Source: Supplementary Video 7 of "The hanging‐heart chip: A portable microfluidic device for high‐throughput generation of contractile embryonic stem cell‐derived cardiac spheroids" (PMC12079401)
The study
The authors build a portable, pump-free microfluidic chip with 50 through-holes, each holding a hanging drop of medium. Mouse embryonic D3 stem cells are loaded by pipette, gather into one spheroid per drop, and are kept for up to 15 days in medium without LIF, intended to let them differentiate towards heart muscle. Three cell loading densities are compared.

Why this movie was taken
It is one of a set filming spheroids from each loading density; this one is listed as 9 × 10^4 cells/mL, the highest. It is a colour transmitted-light view with no fluorescent marker or stated drug. There is one panel: a round opening (2 mm across by design) with a dark spheroid inside, surrounded by the chip material. Culture day is not given, and no clock or scale bar is printed. The methods give 25 frames per second for recordings of spheroids, but the playback speed of this file is not confirmed.

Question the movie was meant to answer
Does a spheroid grown from this loading density show any movement of its own, and if so, of what kind and where?

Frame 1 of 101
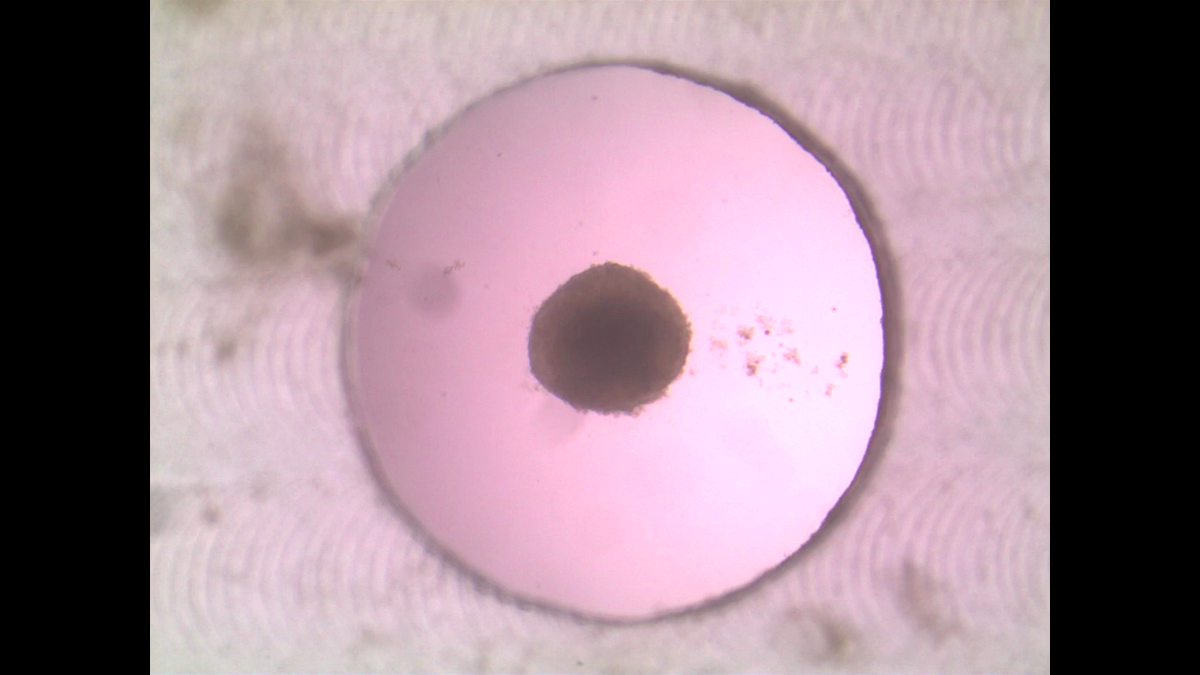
The mouse embryonic stem cells in this hanging drop have gathered into a single compact spheroid, an embryoid body, because cells that settle in a drop with no surface to grip adhere to one another, largely through E-cadherin. Without LIF, the cells lose the signal that helps hold them pluripotent. In other embryoid body cultures, some then pass through mesoderm to become cardiomyocytes, which fire spontaneously: each action potential lets in calcium, more is released from internal stores, myosin pulls on actin, and gap junctions spread the beat to coupled neighbours.

If the opening is 2 mm wide, this spheroid is about 0.6 mm across. It is nearly round with a finely knobbly rim, where individual cells or small clusters protrude. Its centre transmits least light, as expected from the longest path through packed cells; at this size oxygen may run short in the core, but darkness alone does not show cell death. The loose clumps between spheroid and wall are probably shed or never-incorporated cells, some perhaps dead.

One frame cannot reveal beating. The test is whether the tissue shortens and relaxes rhythmically, throughout or in one patch, and whether the loose clumps move independently or are merely carried by the medium.

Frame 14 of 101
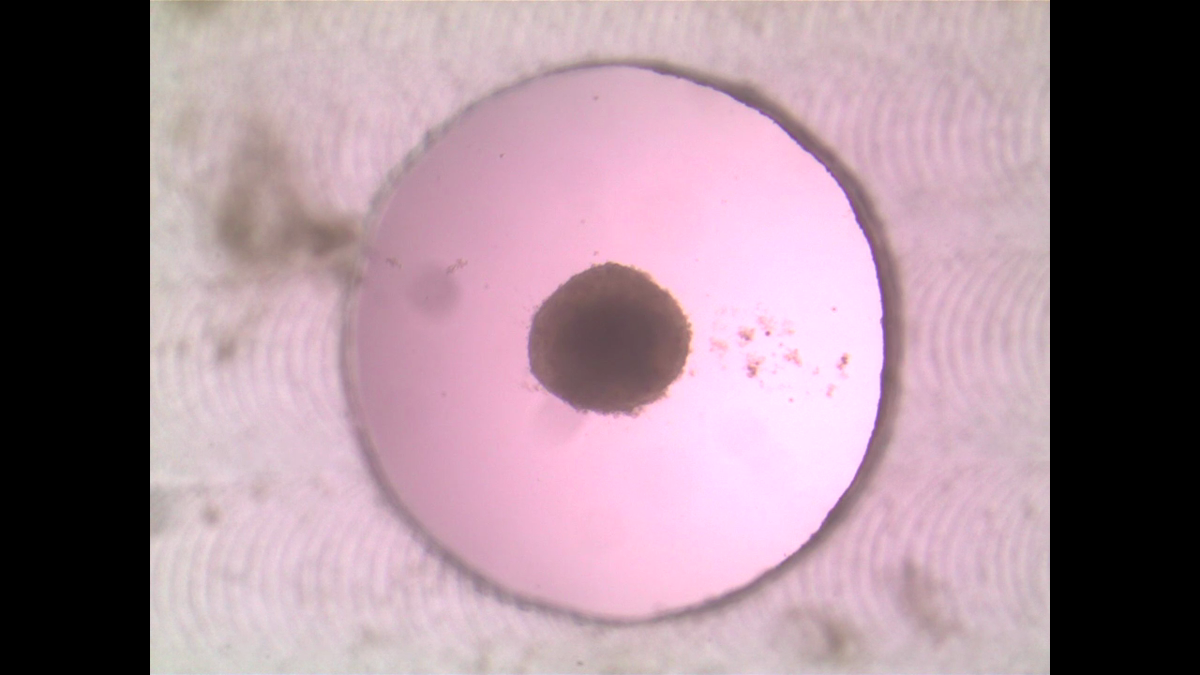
The embryoid body is already twitching weakly, probably because a small patch of coupled heart muscle is shortening near its surface. The sector of rim that faces the loose clumps draws in and returns by about 1 µm every two or three frames, too little to catch by eye. In step with it the loose clumps rock to and fro by 2–3 µm, moving away as the rim draws in. The chip wall and the spheroid's upper rim hold still, so a shaking stage would not explain it. In a spheroid from a lower loading density in the same set, debris rocks in the same way with each obvious beat.

The true rate is uncertain. At 25 frames per second this would be about ten twitches a second, far above the 49–78 per minute reported in one study of mouse iPS-derived heart cells (PMC7169008), so the frames may be spaced more widely than that.

Slower movement runs underneath. A clump on the far side of the spheroid glides about 8 µm toward it, while the loose group drifts about 5 µm and the spheroid turns by about 0.3°, which suggests a gentle current.

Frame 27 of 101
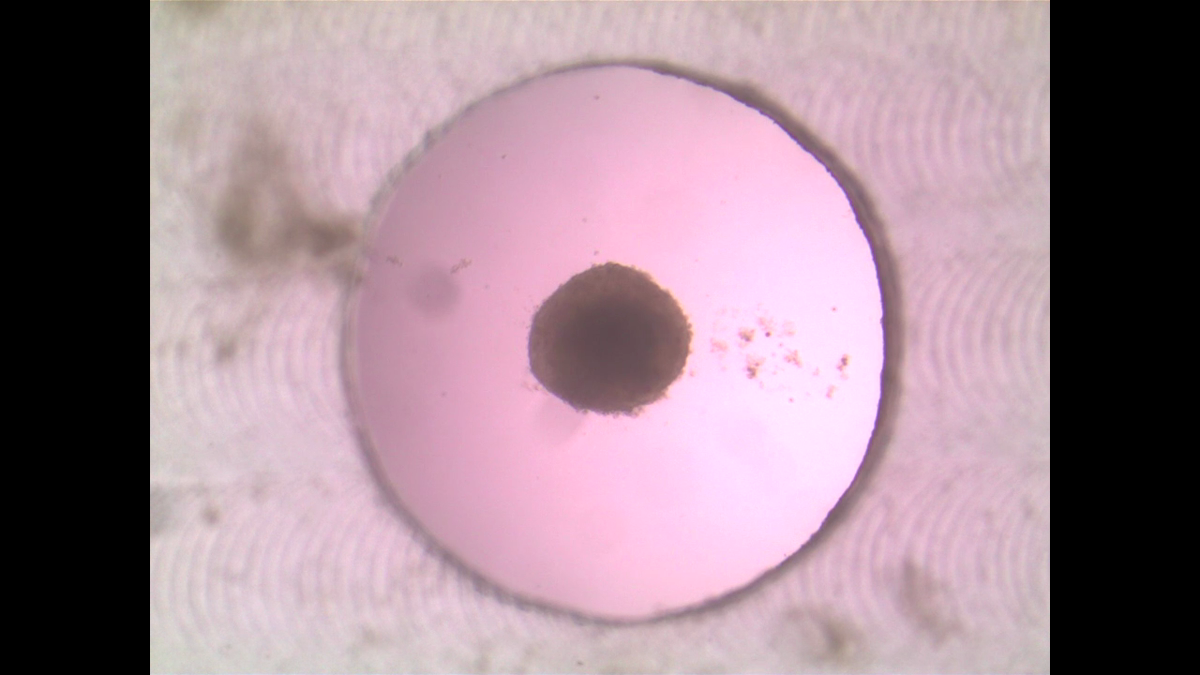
The embryoid body keeps up its faint local twitch, somewhat weaker than before: the rim facing the loose group draws in by a micrometre or less, most clearly at frames 17, 19 and 23, and the loose clumps still rock about 2 µm in time with it. The rest of the outline and the protruding rim clusters keep their arrangement, so any contracting tissue is probably a small patch tethered to quiet neighbours, not a coordinated beat of the whole body.

The medium also moves. A small cell or debris clump on the side away from the loose group glides steadily toward the spheroid, by about 15 µm, without reversing. The loose group drifts about 4 µm, and the spheroid itself turns a further 0.3° in the same clockwise sense. A one-way glide that also turns the tissue fits a slow current in the drop, separate from the back-and-forth rocking.

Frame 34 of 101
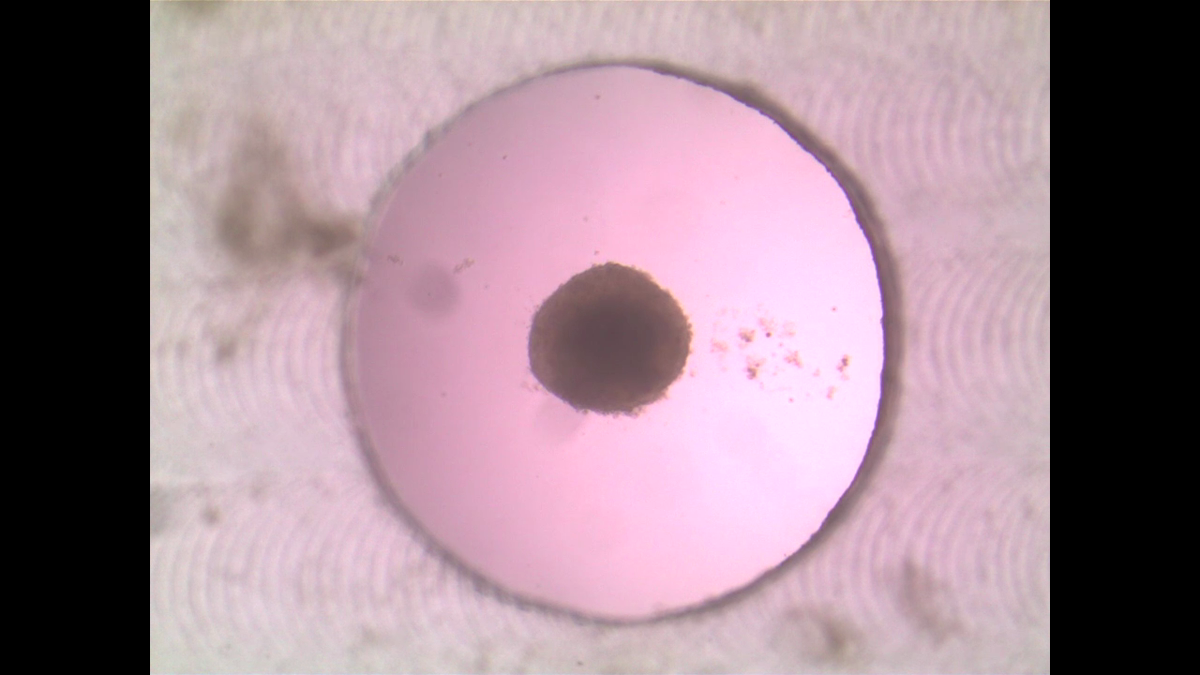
The embryoid body's local twitch fades to the limit of what can be measured here: the rim facing the loose group now barely moves, and its protruding clusters hold their places. The loose clumps still make small to-and-fro shifts of 1–2 µm, so the contracting patch may be working more weakly rather than having stopped. Waxing and waning would fit a small or poorly coupled group of heart cells, but beats falling between frames could look the same.

The small clump on the side away from the loose group glides about another 10 µm toward the spheroid, while a neighbour nearer the wall moves less and the loose group drifts only 2 µm or so. Uneven flow of the medium remains the likelier cause of this one-way movement than any pull from the tissue.

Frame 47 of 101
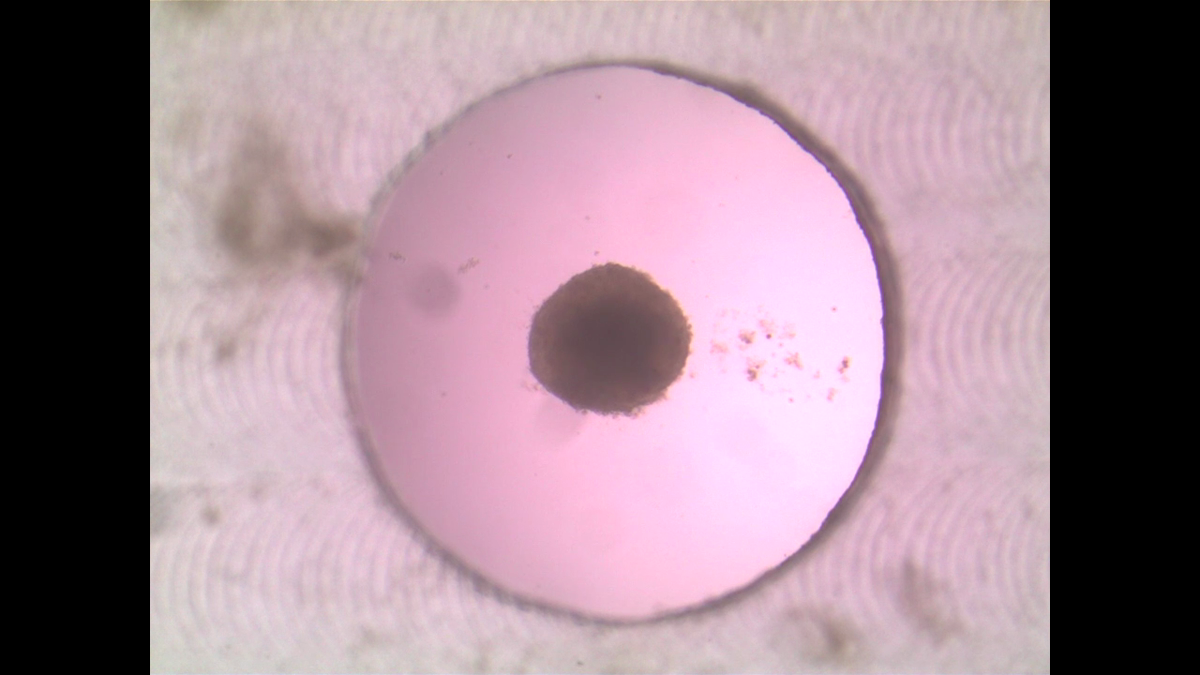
The whole content of the drop lurches between frames 36 and 37. The embryoid body shifts about 3.5 µm away from the loose group, and the loose clumps jump about 4 µm; a speck higher in the drop jumps about 11 µm, while the chip wall stays still. The spheroid keeps its size and moves almost rigidly, then slides back over roughly ten frames. A muscle beat should deform the tissue and relax quickly, so a knock or a sudden adjustment of the drop's free surface is the likelier cause, although no frame shows what triggered it.

Afterwards the local twitch at the rim facing the loose group stays very weak, with the loose clumps rocking about 2 µm. Cardiomyocytes, if present, therefore deform very little of the surface here.

The clump beyond the spheroid glides another 18 µm or so in the same direction. At roughly 35 µm per second, if 25 frames per second holds, this is far too fast for crawling cells and fits flow of the medium.

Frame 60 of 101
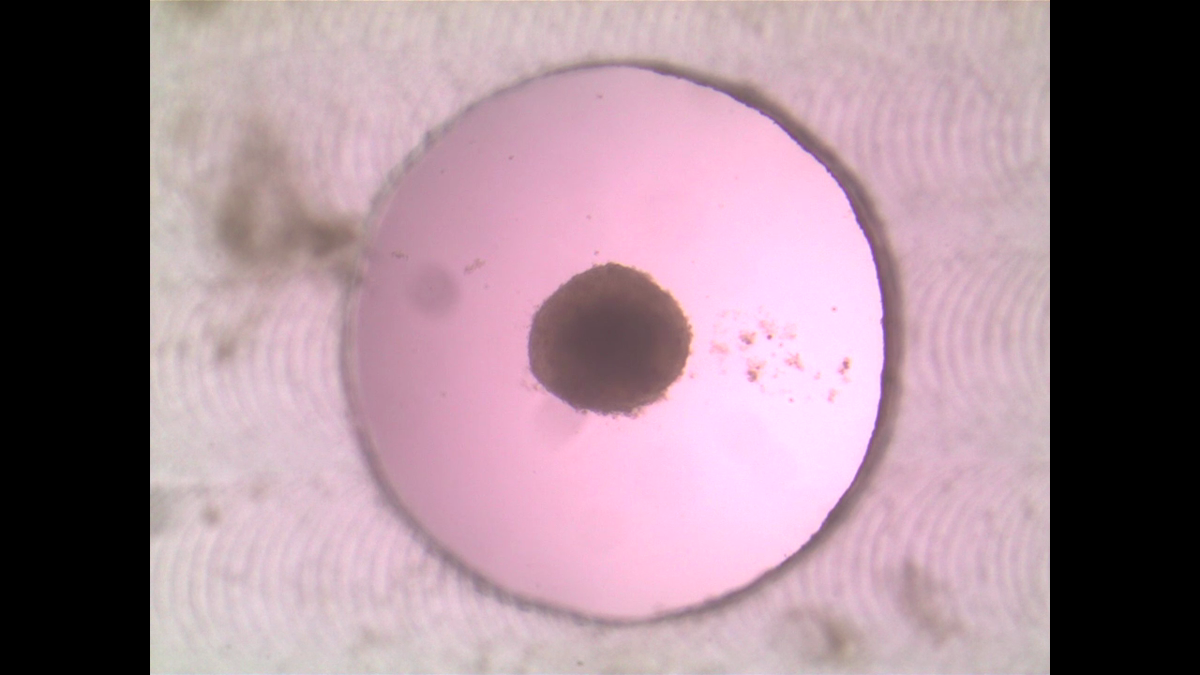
The embryoid body still twitches only faintly: the rim facing the loose group moves by well under a micrometre, with one clearer inward step at frame 56, and the loose clumps rock about 2 µm in time with it. The rest of the rim and its protruding clusters hold their arrangement. If a patch of heart muscle is responsible, it is too small, too deep or too loosely coupled to pull the whole body.

The clump beyond the spheroid glides about another 20 µm in the same direction without reversing. Its neighbour nearer the wall covers about half that, and specks higher in the drop move only a few micrometres. The spheroid turns about another 0.2° and the loose group drifts 3–4 µm in the same clockwise sense, so both are carried slowly, probably because they have settled near the drop's lower surface where flow may be slower. Evaporation or lamp warming could drive such a current.

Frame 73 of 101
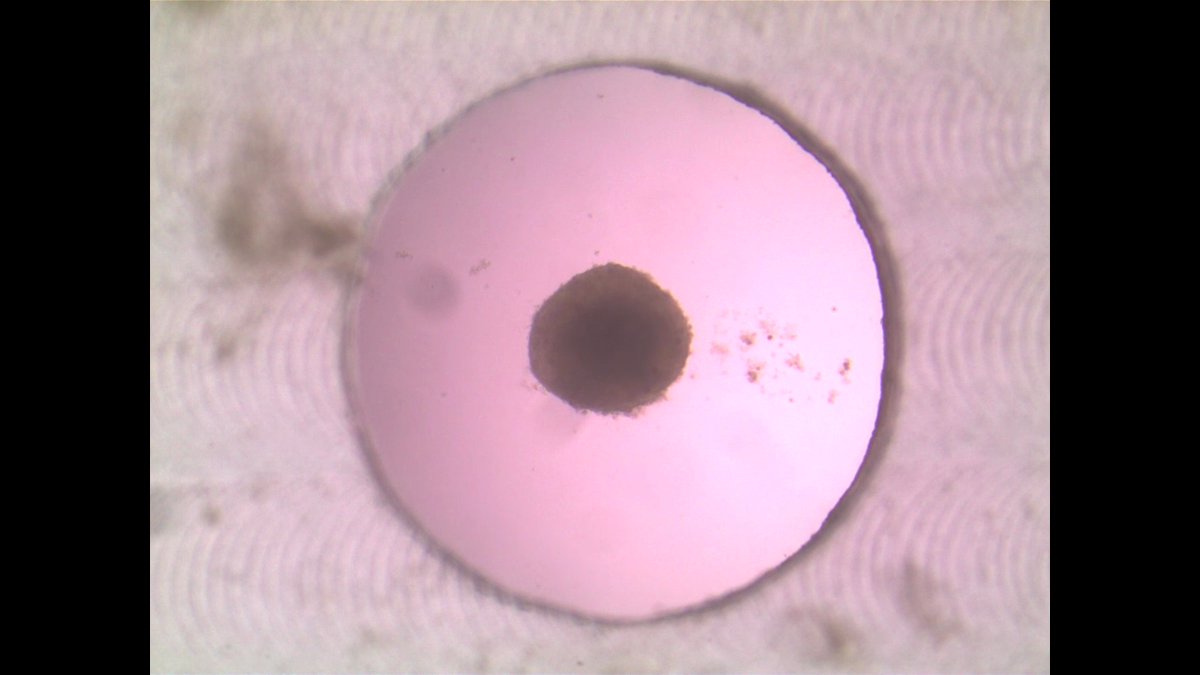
The embryoid body's local twitch picks up again: the rim facing the loose group draws in more clearly at frames 65 and 70, by up to about a micrometre, and the loose clumps rock with it. The wall and the upper rim do not join in, which again points to a small contracting patch on that side. Culture day matters for how this is read. In one study, wild-type mouse embryoid bodies had beating cells only from day 8 (PMC10729424), so feeble local movement could be young, sparse heart muscle or a limited yield in an older spheroid; the frames cannot tell these apart.

The clump beyond the spheroid glides about another 20 µm, its neighbour nearer the wall somewhat less, and the higher specks only several micrometres. The clump has held a similar pace since the previous interval without stopping or reversing, which points to a persistent current in the medium rather than pulses from the tissue.

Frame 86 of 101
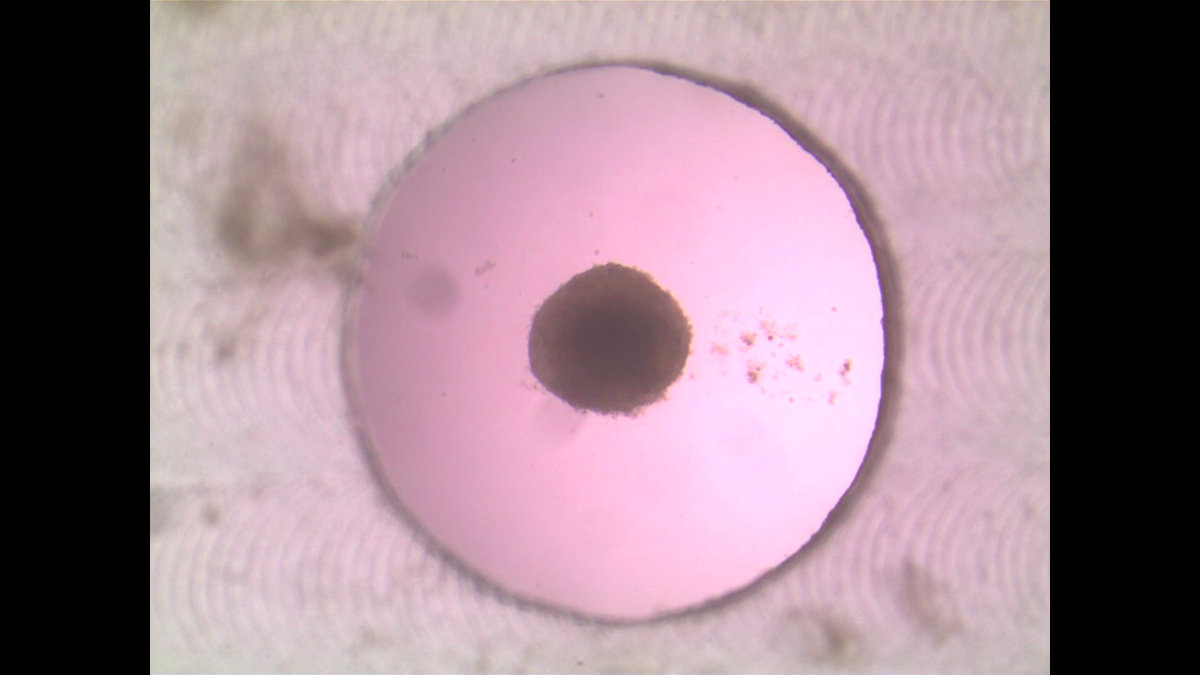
The embryoid body twitches most clearly since the early frames: the rim facing the loose group draws in at frames 75, 83 and 86, by roughly 1 µm averaged along that sector, and the loose clumps rock 2–3 µm in time with it. This is far below 1% of the spheroid's diameter, as expected if a small contracting patch is held by stiff, non-contractile neighbours. The uneven spacing suggests irregular firing, but the frames are too sparse to separate that from beats that fall between them. Size may matter too: in other embryoid body cultures it influences cardiac yield, but this single spheroid cannot show whether the high loading density is responsible.

The clump beyond the spheroid glides about another 20 µm in the same direction, and its neighbour nearer the wall now roughly keeps pace, while the higher specks move only several micrometres. The current therefore persists, and the spheroid turns slowly with it by a further 0.2° or so.

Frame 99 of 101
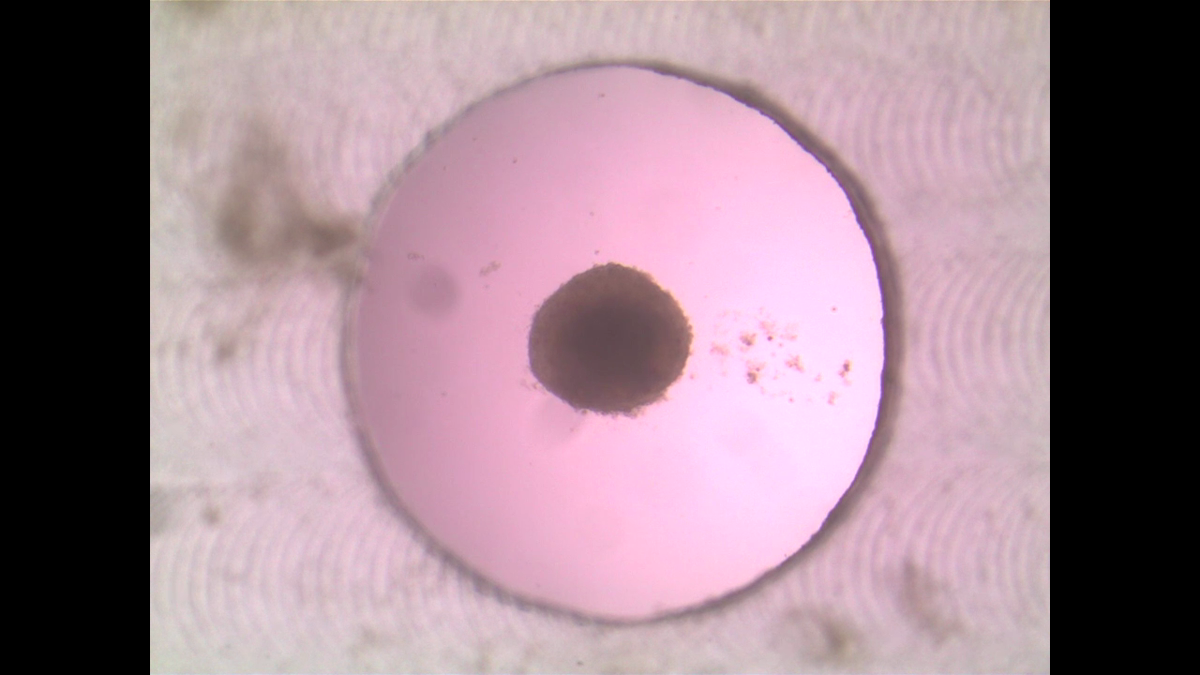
The embryoid body goes on twitching weakly almost to the end of the recording. The rim facing the loose group draws in again around frame 93, by about a micrometre or less, and the loose clumps rock with it. Small specks just off the upper rim stay essentially in place, which suggests that the contracting tissue lies toward the loose group and does not involve the whole surface.

The largest movement is still in the medium. The clump beyond the spheroid glides about another 17–20 µm in the same direction, its neighbour nearer the wall slightly more, and the higher specks several micrometres. This one-way motion fits a current, from evaporation, warming or recent handling.

The movie therefore supports faint, local, repeated movement of the tissue rather than a strong beat. Heart muscle is the likeliest source, but no marker confirms it, and an unknown culture day and a single spheroid leave the effect of loading density open.

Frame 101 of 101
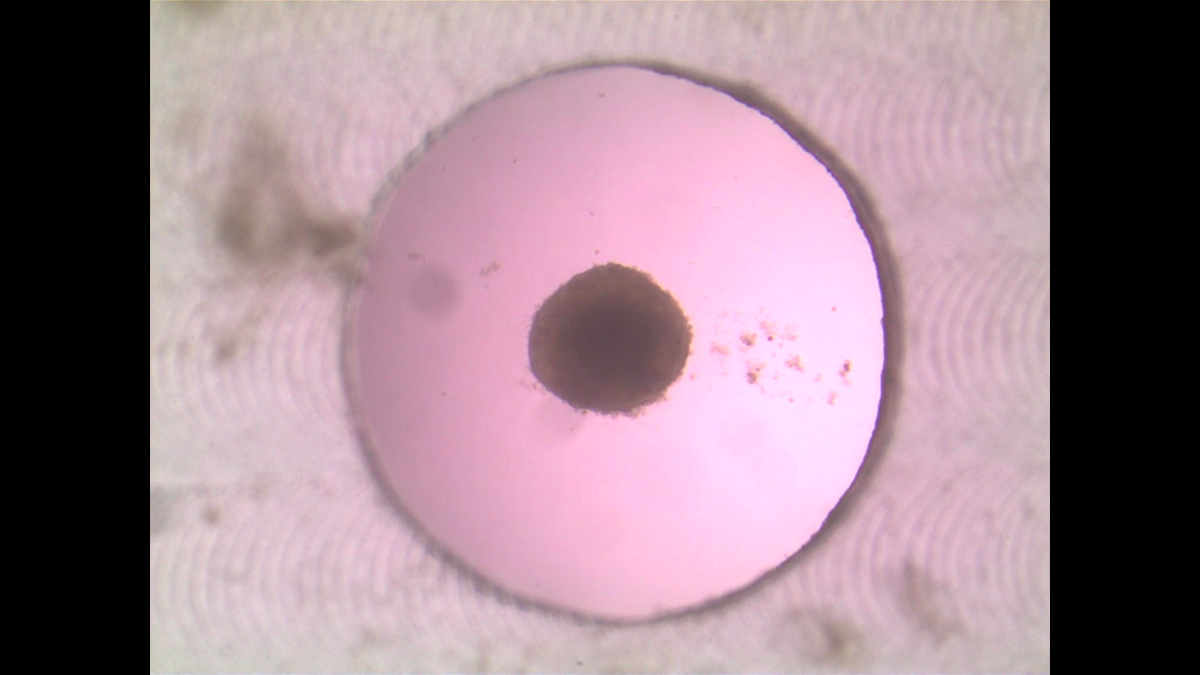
The embryoid body ends the recording with its rim and protruding cell clusters in the same overall arrangement. These last frames are too few to hold a full contraction and relaxation, and no clear twitch falls within them. The clump drifting in the medium moves only 2–3 µm here, too little to say whether the current has changed.

What the movie supports is limited to this: over its 101 frames the spheroid showed a weak, local twitch on the side facing the loose clumps, one near-rigid lurch shared with the rest of the drop, and a slow turn along with the current. Whether the twitch comes from cardiomyocytes, and at what rate they fire, would need a faster recording at higher magnification, calcium imaging or a sarcomere stain such as cardiac troponin T.

